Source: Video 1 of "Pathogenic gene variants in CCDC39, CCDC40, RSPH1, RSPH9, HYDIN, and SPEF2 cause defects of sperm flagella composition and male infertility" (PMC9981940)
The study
The authors examine semen from men carrying variants in genes for parts of the axoneme, the microtubule core shared by motile cilia and sperm flagella (axonemal ruler, radial spoke head, central pair apparatus). They combine semen analysis, immunofluorescence, electron microscopy and high-speed video microscopy.

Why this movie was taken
The text assigns Videos S2 to S9 to individual patients and never cites S1, so this is most probably the healthy control donor sample for comparison; this is inferred, not stated. According to the methods, 10 µl of liquefied ejaculate was filmed at 37°C with a 20x or 40x objective; which one was used here is not given. The image is a single greyscale panel of transmitted light without fluorescent markers: sperm heads appear bright, flagella as thin lines. There are 66 frames; no clock or scale bar is visible in the frames supplied, and the frame interval and playback speed are not given.

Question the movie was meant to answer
How do the sperm and their flagella in this sample behave over time, and do the cells change position?

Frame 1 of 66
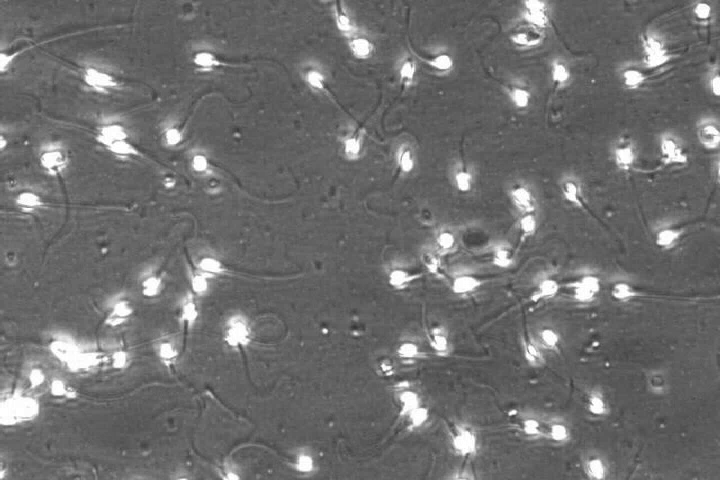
These are human sperm in liquefied semen, each a compact head of tightly packed DNA driven by one long flagellum. Inside the flagellum runs the axoneme, nine doublet microtubules around a central pair. From other work, dynein arms burn ATP to slide neighbouring doublets, and because the doublets are anchored at the base, sliding becomes bending. Radial spokes and the central pair help coordinate which dyneins act when, so bends travel toward the tip and push the cell head-first. The patients' variants affect this machinery, and this sample is probably the healthy comparison. The film tests whether flagella here propagate bends and whether that moves the cells.

At this moment dozens of sperm lie in many orientations, some singly and some with heads touching or tails crossing. Many have long, thin flagella, so gross tail loss is not the general condition, although some tails fade out, perhaps by leaving the focal plane. Tail shapes range from nearly straight to broadly curved or S-shaped, and one flagellum beside a bright head cluster forms a loop. The curves could be bends caught mid-beat or fixed shapes in inactive cells; one frame cannot separate these. Glare around the heads also prevents judging their morphology. Motility remains open until positions and tail shapes can be compared.

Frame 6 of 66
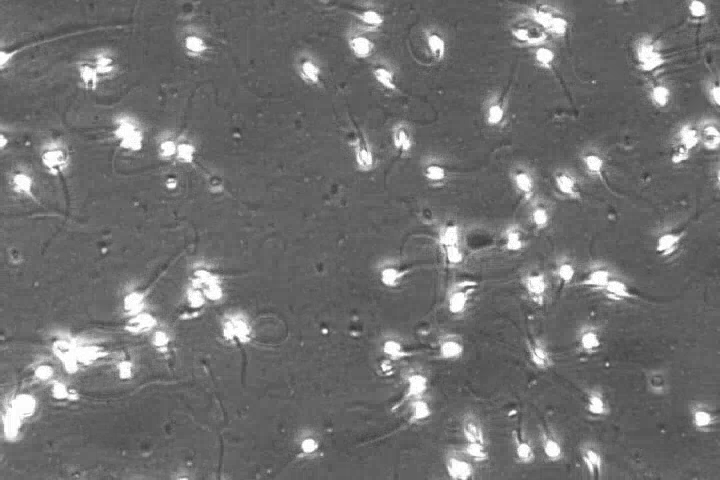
The sperm are swimming: many flagella change shape, and their heads travel through the plasma. The cell above the central group shows both. Its tail first points straight away from the group, then swings to the side with changing curvature, while the head advances with the tail trailing. Another cell swims in from the field's edge. Small debris stays in place, so fluid flow or stage drift cannot explain this. The changing curves are therefore active bends, probably from dynein sliding switched between sides of the axoneme, although these sparse samples do not trace one wave from base to tip.

Activity is mixed. The looped flagellum and the long, nearly straight one at the field's margin barely change, so those cells may be inactive or stuck. Other cells bend their tails with little net travel, probably held by the glass or by neighbours. Many cells shift more after frame 3; simultaneous acceleration is unlikely, so uneven frame timing is probable and speed cannot be read.

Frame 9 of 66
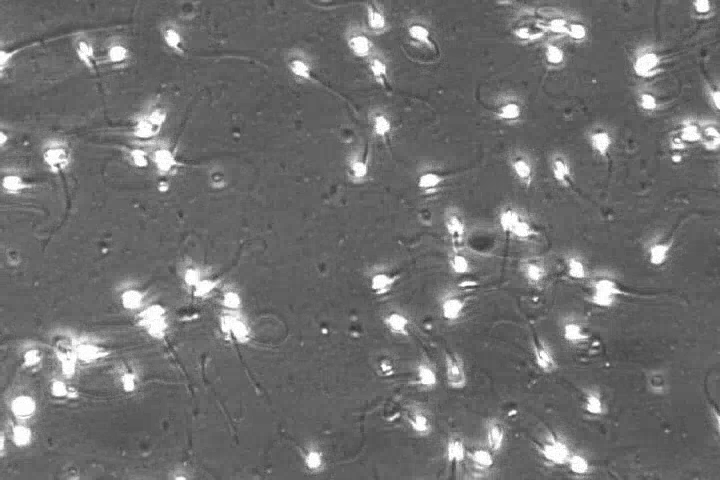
Progressive swimming continues, and one cell in the upper left shows it cleanly: it advances head-first through every frame by roughly a quarter of its visible tail length in total, while its trailing flagellum changes curvature. Its fairly regular steps argue for sustained thrust from repeated bending rather than a passive push.

Bending also steers. Below the upper right cluster, another sperm changes heading: its tail swings round to a strong curve and its head moves off the opposite way. Such asymmetric bends probably come from unequal dynein activity on opposing sides of the axoneme, although contact with the glass could add torque. Two central sperm come together beside the stationary dark body, more likely meeting by chance than attracting one another.

Near the left edge, one sperm moves outward by about a head width as its tail swings behind it. The cell beside it keeps both its head position and its tail curve, so it is probably inactive or stuck rather than held back while beating. The looped flagellum stays unchanged while a tail beside it swings, strengthening the case that it is inactive.

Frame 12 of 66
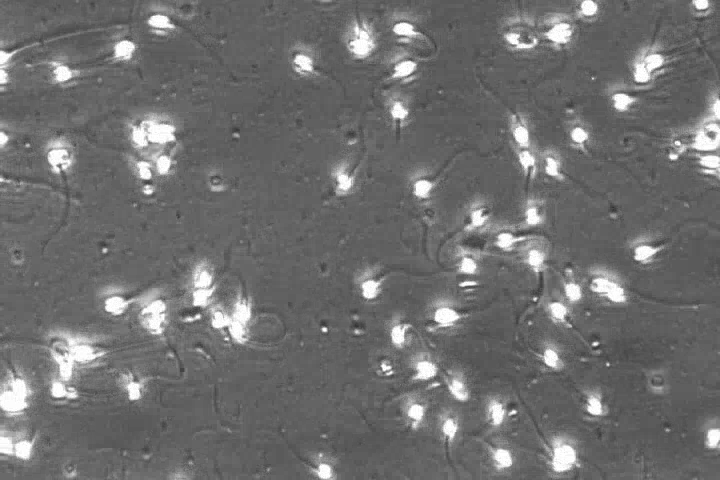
Encounters remain brief while individual sperm keep swimming. The two sperm that had met beside the stationary dark body now separate in opposite directions, one advancing head-first toward that body, which supports a chance encounter over lasting adhesion. Conversely, the sperm that turned below the upper right cluster keeps its new heading, its strongly curved tail now nearly straight, and ends almost head to head with another sperm coming the opposite way. This too is probably chance, in crowded plasma.

In the upper middle, two other neighbours move apart, each trailing its tail, so thrust comes from each flagellum rather than a shared current. Just above and left of the dark body, a nearly straight tail becomes S-shaped as its head advances slightly. Opposite bends along one flagellum fit a travelling wave with dynein activity alternating between sides, although its passage is not resolved. The looped flagellum is still unchanged, so mixed activity persists.

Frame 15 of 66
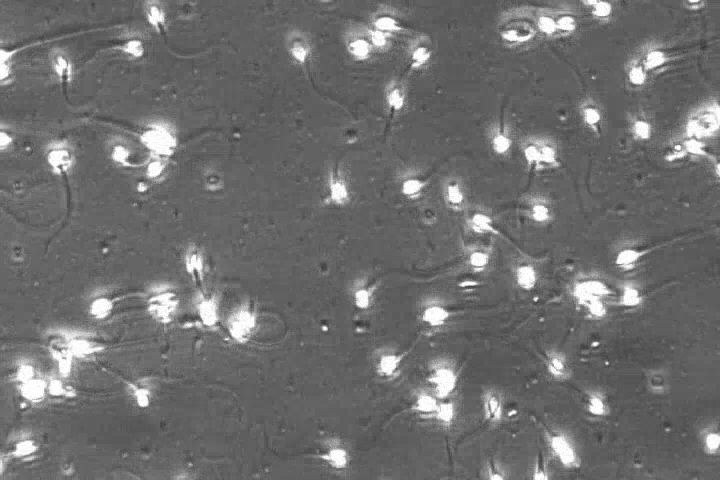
The sperm keep beating and swimming, and one shows the link between flagellum and head. Just above and left of the central group, a cell's raised, curved tail straightens behind it, then curves up again. Its head drifts forward while shifting to one side and back. That return fits a repeating beat, in which each sideways tail swing makes the head yaw, although sparse sampling hides the full cycle.

Below it, a sperm beside the dark body turns and advances as its hooked tail straightens. Its neighbour swims away, tail trailing.

The head-to-head pair below the upper right cluster separates, supporting chance contact, but one partner then meets another sperm. To the right of the dark body, several heads crowd together. Collision seems likely; adhesion remains possible until we see whether they part.

The looped flagellum is still unchanged, and a sperm near the left edge keeps both its head position and tail curve. Such cells are probably inactive, so motility remains mixed.

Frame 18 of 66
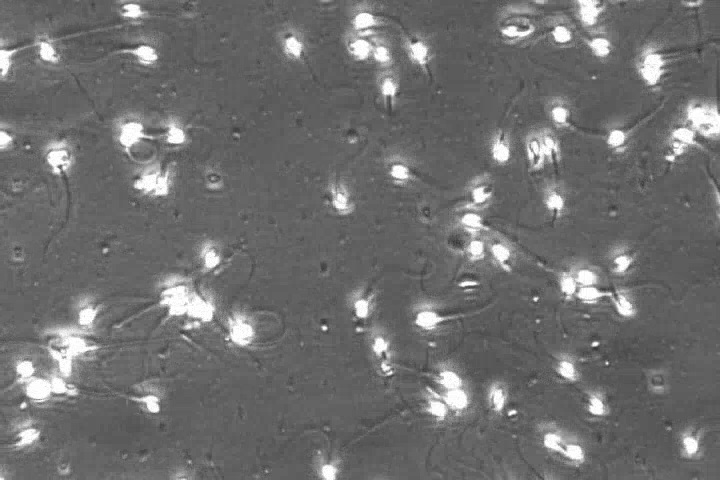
The flagella keep driving the sperm forward and steering them. Below the upper right cluster, one cell turns from heading up the field to swimming left as its tail swings round from behind and below to trail on the right. A neighbour follows in the same general direction with its own tail trailing, while others head elsewhere, so a shared current is unlikely. Nearer the centre, a sperm first advances to the right, then turns upward as the base of its tail bends sharply. Asymmetric dynein-driven bending probably produces both turns, with possible help from the glass.

The dark body is no longer stationary: it shifts left by more than a head width as swimmers crowd against it, while debris nearby stays put, so their thrust probably pushes it.

The heads crowded right of the dark body shift apart, then close up again. Rigid adhesion is therefore unlikely, though loose or tail contact remains possible. In the upper left, a similar group spreads out, revealing a ring-shaped flagellum that may be coiled or merely strongly bent.

The looped flagellum and the fixed, curved sperm near the left edge remain unchanged, so motility is still mixed.

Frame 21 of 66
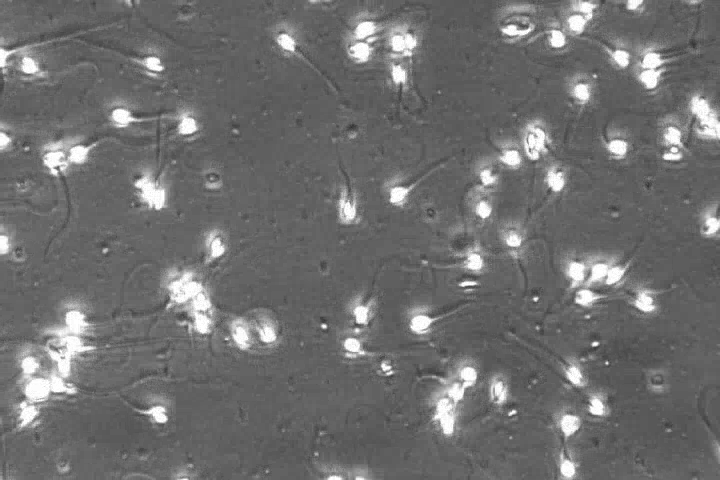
Sperm that briefly shared a heading now go separate ways, more evidence that each flagellum sets its own course. Below the upper right cluster, the leftward leader turns up the field as its tail swings from its right side to below. Its follower continues left, then moves back right with its tail bent behind it. Unequal bending on the two sides of the axoneme probably steers both.

A sperm above and left of the dark body shows thrust without progress: its tail sweeps from below to above as its head shifts the opposite way, probably a recoil.

Right of the dark body, one cell leaves the crowd while another joins, so contact there is loose. In the upper left, the ring opens as one cell swims off, so it was a transient bend or overlap, not a fixed coil.

The curved sperm near the left edge remains unchanged, but a second head now emerges across the looped flagellum. Either a neighbour is crossing it, or the loop belongs to a moving cell, so its inactivity is less certain.

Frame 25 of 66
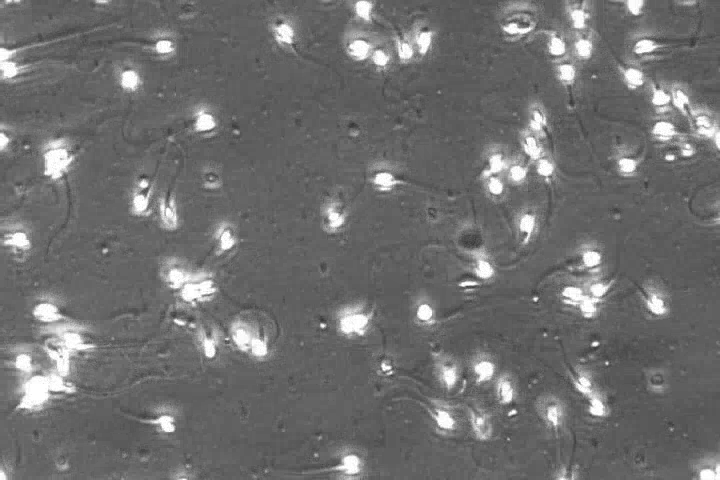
The sperm continue to swim and steer independently, and one cell now shows the beat's mechanical recoil more clearly. Below the upper right cluster, a sperm's head drifts rightward while its tail lies up and to the left. The tail then appears on the other side and the head jumps back left. The flagellum and head probably push each other sideways with each reversal of dynein-driven bending, though sampling is too coarse to follow a full cycle.

Beyond it, a cell swimming up the field gains ground as its tail crosses from left to right, so side-to-side bending there accompanies net thrust.

Contacts keep dissolving: the chained heads in the lower middle spread into separate swimmers, arguing against firm agglutination, while two heads left of them come together.

At the loop, the second head stays rather than passing, both heads shift and the loop's outline changes, so my earlier reading of that flagellum as inactive is doubtful. The curved left-edge sperm keeps its tail shape even as a neighbour's head meets it.

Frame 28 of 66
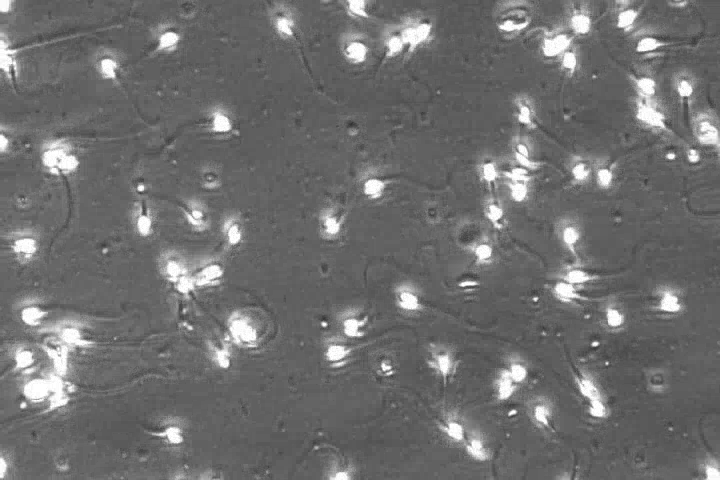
Propulsion is breaking up the lower right group: its upper cell swims up and left with its tail now trailing below, another leaves down and right, and two remain side by side, drifting left with roughly parallel tails. These different headings again argue against a current or firm adhesion. The two side-by-side cells may be moving together by chance or by fluid coupling, which one short interval cannot separate.

Bend reversal accompanies thrust in a sperm below and left of the dark body. Its head advances up and left while its tail swings from one side of its path to the other, probably as dynein activity switches sides. Above and right of that body, another sperm advances as its tail forms a hook, then extends behind it, fitting a bend moving toward the tip, though I cannot trace it continuously.

Above, two sperm converge from opposite directions. The two heads at the loop now overlap while the arc persists, so its ownership remains unclear. The left-edge tail is still fixed.

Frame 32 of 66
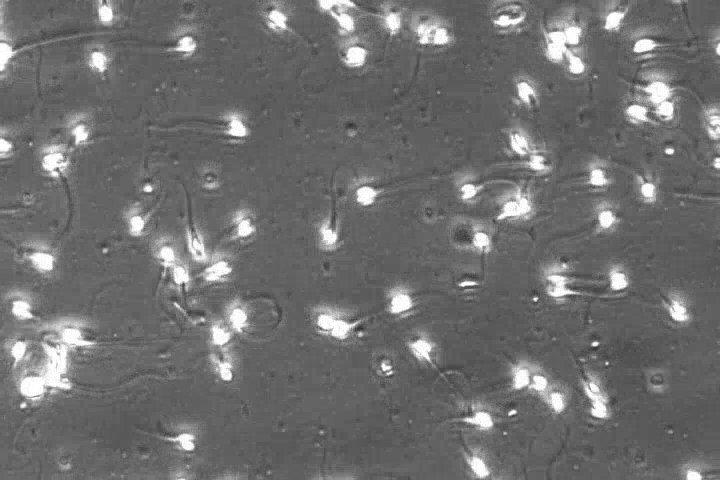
The flagella keep steering as well as pushing. Right of the dark body, one sperm first gains ground up the field, then its head dips and rises again as it moves right, while its tail goes from below to trailing on the left. This zigzag fits head recoil superimposed on a turn, probably driven by uneven bending on the two sides of the axoneme.

Just above, the two converging sperm part. I cannot tell whether they passed or turned away, but one then outpaces the other rightward with its tail trailing. The side-by-side pair still edges left, so its association outlasts a passing contact, by adhesion, fluid coupling or chance. In the lower middle, another cell advances up and left as its hooked tail extends behind it.

At the loop, one head shifts away while the other stays at the arc's end. The loop therefore probably belongs to that remaining cell, reviving the possibility of a persistently coiled flagellum. The fixed left-edge tail is unchanged.

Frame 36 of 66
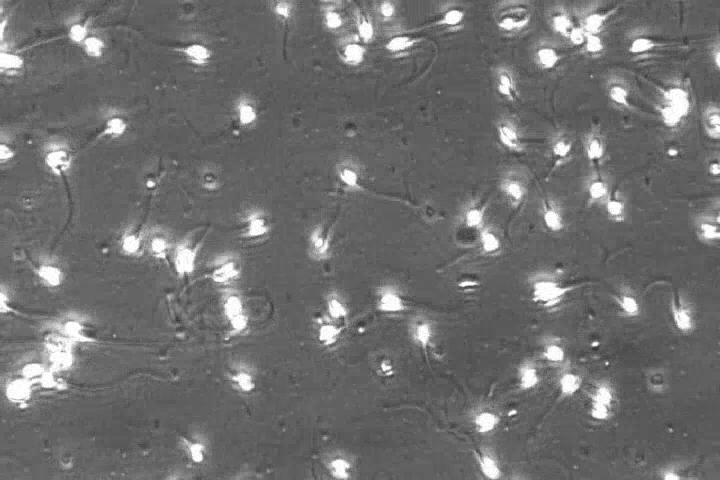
The sperm keep turning as they swim, and the head again follows the flagellum. Right of the dark body, one sperm changes from a rightward to an upward heading while its tail moves from its left to below, then gains ground steadily. Unequal dynein-driven bending probably produces the turn, with possible torque from the glass. In the centre, another advances up and left as its tail swings through several angles. Its lower neighbour also bends its tail but gains only about half as much ground, nearly one head width, so actively beating cells differ in how well they convert bending into progress.

In the upper middle, two adjacent heads part in opposite directions, again consistent with loose contact. The side-by-side pair at the right now overlaps and still edges left, making adhesion more plausible, though not proven.

At the loop, the displaced head returns beside the other while the arc persists. My assignment of the loop to one cell is therefore less secure; the two may be tethered. The left-edge tail remains fixed, so activity is still mixed.

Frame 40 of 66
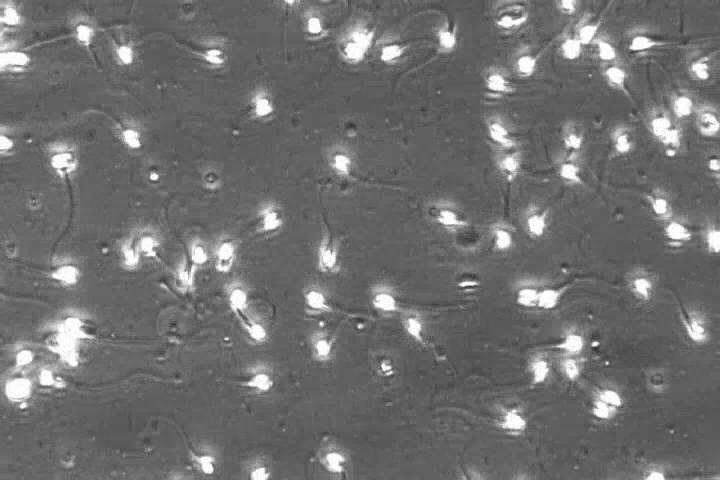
The flagella keep turning and propelling individual sperm. Right of the dark body, one head drifts right and then back left as its tail swings over it from upper left to upper right, fitting a dynein-driven bend reversal with recoil and perhaps a turn. Farther right, another sperm's tail moves from above to behind and its head gains ground rightward, so here reorientation leads to progression.

Contacts loosen again: the dense upper right cluster opens into distinct heads, and the two sperm by the dark body part, one swimming left past it. The slowly left-moving pair stays together, its heads again distinguishable, while the bend in its trailing tail changes, so at least one member is beating; adhesion or fluid coupling remains possible.

At the loop, the lower head moves down and right with a straight tail apparently leading back to the upper head. The persistent loop therefore more likely belongs to the upper cell, though the two may be tethered. The left-edge tail is still fixed.

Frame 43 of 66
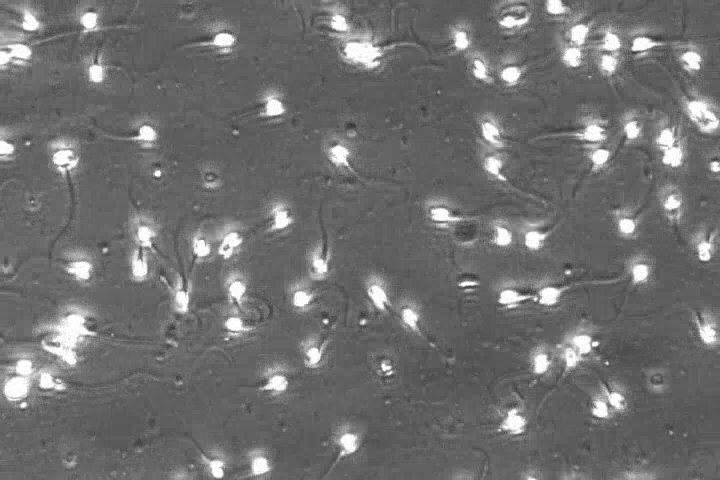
The flagella again turn neighbouring sperm onto their own courses. Above and right of the dark body, one tail swings from below the head to trail nearly straight on the left, and its head moves right. Just below, a cell's tail sweeps from its right side, through below, to lower left as its head shifts up and right. To their left, another sperm moves left as its tail swings from below to lower right. Uneven dynein-driven bending probably steers all three.

In the upper middle, one sperm swims left into a bright group while its neighbour moves right, so crowding still reflects individual paths.

The slowly left-moving pair now separates: the leader advances while the other stays, its tail straightening. This weakens firm head adhesion, though tail contact may remain.

At the loop, the lower head swings beneath the upper one without leaving, which favours a tether; the arc's owner remains unclear. The left-edge tail is still fixed.

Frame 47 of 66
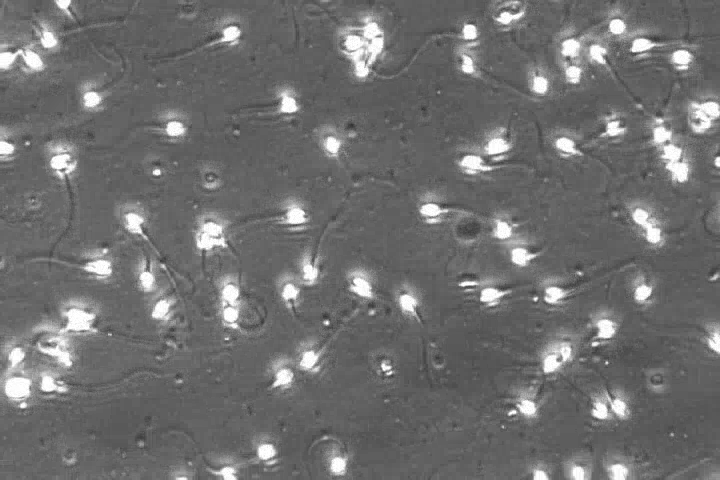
Steering now produces near-reversals. At the bottom of the field, a sperm first edges up and right; its tail then sweeps from below, through its left side, to arch above it, and the head turns downward. Above and right of the dark body, the cell that had been rising rightward beneath its neighbour comes close to it, then backs away leftward, its tail passing from lower left to a hook on the right before trailing. Strongly uneven dynein-driven bending probably produces both turns; contact may have helped the second.

Crowding also makes new contacts. Farther right, one sperm swims into two others and three heads line up in a chain, while just below two more heads meet. The slow left-moving pair keeps spreading as its leader advances, arguing against head adhesion.

In the upper left, another cell still progresses steadily rightward. At the loop, the two heads draw together without parting and the arc persists, again favouring a tether. The left-edge tail stays fixed.

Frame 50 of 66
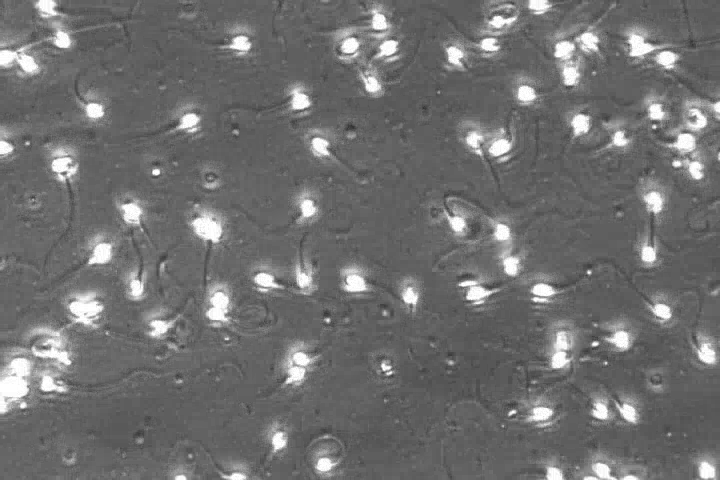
One-sided bending now turns sperm tightly. At the dark body, a cell that lay with its tail to the right curls its head down and right across that body, its flagellum forming a hook above. At the bottom of the field, the cell that had just turned downward edges left while its arched tail curls into an almost closed ring. Sustained dynein bias toward one side of the axoneme could produce both shapes, although a ring this brief may be a passing bend.

Contacts are also breaking up. The bright upper-middle cluster opens into four heads, the three-head chain at the right loses its upper member, and the two heads just below it part, arguing against firm agglutination. Below them, another sperm advances down and right, tail trailing.

In the slow left-moving pair, the rear cell advances again, so its earlier halt was temporary. At the loop, both heads shift left together and the arc's outline changes, supporting a tether and activity in at least one cell. The left-edge tail remains essentially fixed.

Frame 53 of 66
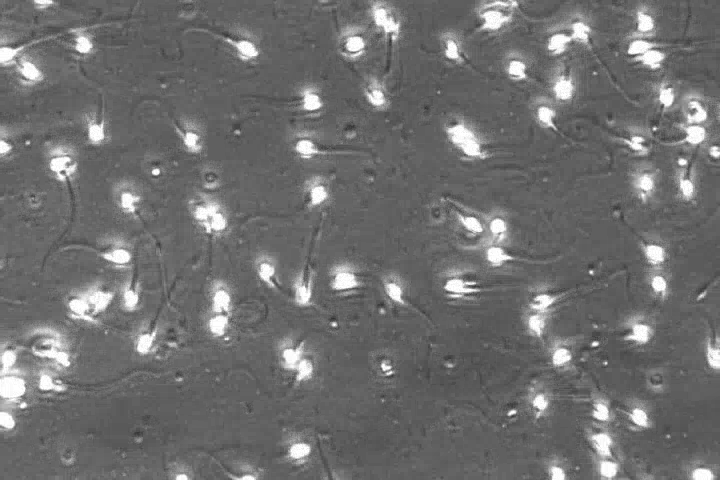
Curved flagella can reopen and resume thrust. The sperm whose tail curled into a ring at the bottom of the field swims out of view, leaving only its extended flagellum trailing, so the ring was a passing bend rather than a fixed coil.

Steering stays strong. At the right, a sperm that had been heading down and right turns upward as its tail moves from upper left to below, probably through one-sided dynein bias. Just above, another's tail swings from upper right to upper left while its head shifts left, then right, fitting mechanical recoil. Farther up, two neighbours part leftward and rightward.

The former slow pair now differs: the leader gains ground leftward, while the rear cell dips without progressing as a third sperm swims up against it. Contact may be hindering it, but its own beat could equally explain the stall.

At the loop, the heads separate slightly while the arc persists; the left-edge tail remains fixed.

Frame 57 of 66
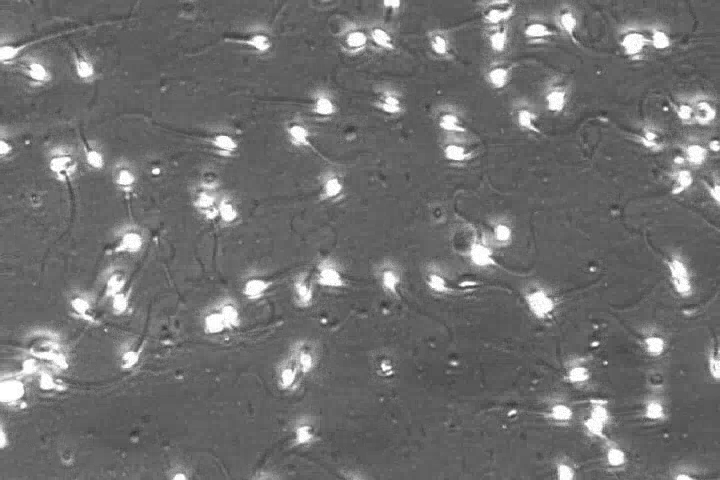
Sustained flagellar beating carries a sperm forward even as it rocks the head sideways. In the upper left, one cell gains rightward in every frame, by roughly a third of its visible tail length, while its head rises, dips and partly recovers and its tail ends up trailing behind. This supports repeated dynein-driven bends that alternate sides, their sideways recoil riding on net thrust.

Thrust also creates new contacts. Right of centre, a sperm with a trailing tail advances down and right into a neighbour whose tail keeps arching and changing shape, so both beat as their heads overlap. At the lower right, two stacked sperm close together, the follower's tail bending into an S.

The leader of the former slow pair still progresses leftward; the rear cell stays put as the third sperm pushes fully onto its head, making obstruction more plausible.

At the loop, the lower head swings away and returns, again favouring a tether. The left-edge tail remains fixed.

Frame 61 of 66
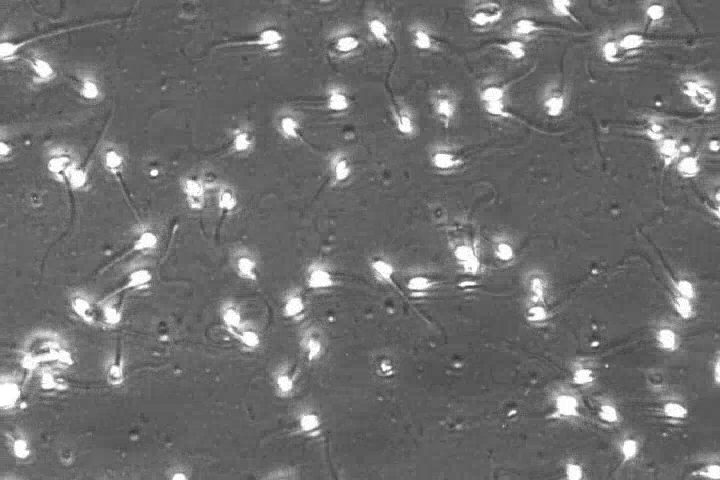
Swimming sperm keep turning away from brief contacts under their own thrust. In the upper middle right, two stacked sperm part: the upper cell moves up with its tail now below it, while the lower first shifts right, then moves left with its tail trailing. Left of centre, another shifts left and then climbs as its tail swings from its right side to below. Uneven dynein-driven bending probably produces these turns, although contact could add torque.

Progression elsewhere is steadier. At the lower right, one sperm gains rightward in every frame, and the upper-left swimmer still advances rightward while its head rocks.

New contacts also form, as two sperm converge head to head at the upper right with their tails on different courses.

Near the left edge, a swimmer moves down and left into the fixed cell, whose curved tail stays unchanged. The long, straight tail at the upper left margin is also unchanged, so inactive or stuck cells persist among vigorous ones.

